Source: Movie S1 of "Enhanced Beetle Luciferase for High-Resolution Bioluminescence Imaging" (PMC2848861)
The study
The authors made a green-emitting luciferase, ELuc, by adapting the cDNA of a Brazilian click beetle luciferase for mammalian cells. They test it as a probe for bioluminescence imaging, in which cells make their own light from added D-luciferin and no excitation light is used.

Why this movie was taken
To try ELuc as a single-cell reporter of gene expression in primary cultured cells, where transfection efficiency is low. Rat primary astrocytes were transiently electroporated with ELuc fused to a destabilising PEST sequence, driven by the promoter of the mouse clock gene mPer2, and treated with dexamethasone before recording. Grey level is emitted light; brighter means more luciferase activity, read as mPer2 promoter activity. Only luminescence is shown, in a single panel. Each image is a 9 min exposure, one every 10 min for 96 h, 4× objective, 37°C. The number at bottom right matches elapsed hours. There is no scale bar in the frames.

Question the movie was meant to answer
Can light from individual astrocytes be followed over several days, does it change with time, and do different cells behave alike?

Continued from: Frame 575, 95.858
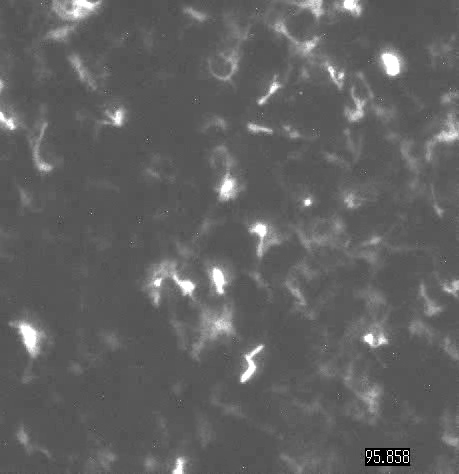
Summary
Rat astrocytes each run a circadian clock. From other work, astrocytes show daily *Per1* and *Per2* rhythms (PMC2758999), with CLOCK/BMAL1 driving *Per2* and PER/CRY later repressing that drive. Dexamethasone can align separate cellular clocks. ELuc light reports the balance between promoter-driven synthesis and PEST-hastened loss, though cell shape, ATP and luciferin also affect it.

Light fell in most astrocytes from the start, with a pause at about 10-12.5 h, to a low near 24-25 h, partly perhaps as an acute dexamethasone response waned. ELuc also dims through the first day in the authors' brain-slice movie with a *Bmal1* promoter, so settling of the culture or substrate could contribute. Light then peaked near 36 h, reached a second low near 48 h, peaked broadly at 61-64 h and was low again near 73-75 h. The third recovery was patchier, cresting at about 84-88 h, and many cells were falling again by 96 h. Lows about 24-25 h apart fit delayed feedback. Peak times scattered more with each cycle, so drifting phases probably explain part of the weak last cycle, as in fibroblast cultures, where population damping reflects desynchronising single cells (PMC3315561). Plasmid or substrate loss and failing health could add to it.

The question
Partly to clearly. Individual astrocytes can be followed for days: the central cell and the cell below it remain recognisable from 31.73 to 95.858 h, although crowded, motile and faint cells are easily lost. Their light clearly changes: most cells are dim at 21.71 h, and many are bright at 31.73 and again at 56.112 h. Intermediate frames supply the lows near 24-25, 48 and 73-75 h.

Cells behave only loosely alike. Across lit regions, the middle four-fifths of peaks fell at about 33-40 h in the first cycle, 57-69 h in the second and 79-91 h in the third. The spindle cell reached its first low near 28 h, peaked near 35 h and later sank to background. The central cell recovered from about 70 h while the cell below it declined from about 63 h to the end. Saturation, shape change, overlap between cells and the lack of a non-rhythmic promoter control prevent firm single-cell periods or phases.

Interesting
1. Shape sometimes changes with light. The central cell was compact with one process near 24.5 h, fanned out near 40 h, and compact again near 54.6 h. Clock-linked remodelling is possible, but enzyme concentration or visibility may explain it. Low confidence. Test: a constitutive membrane marker alongside ELuc, with and without *Bmal1* knockdown.

2. Small compact bodies have different fates. One below the four-pointed cell brightened from about 62 h, elongated at 69.6 h and lost most of its light within an hour, disappearing by about 72 h. Death or ATP loss is likelier than promoter shutdown; detachment also fits. Moderate confidence that it is not clock-driven. Another, inside the branched cell's arc, faded over about 4 h to 21 h, but a body there was visible again by about 30 h, so dimming alone does not show death. Test: viability dye, an ATP sensor and a constitutive luciferase.

3. Crescent- or ring-shaped astrocytes border dark spaces at upper centre, at 56.112 and 95.858 h. They may curve around unlabelled cells, or enzyme may be excluded from a large nucleus or vacuole. The shape is clear; its cause is uncertain. Test: higher magnification with nuclear, membrane and cell-type markers.

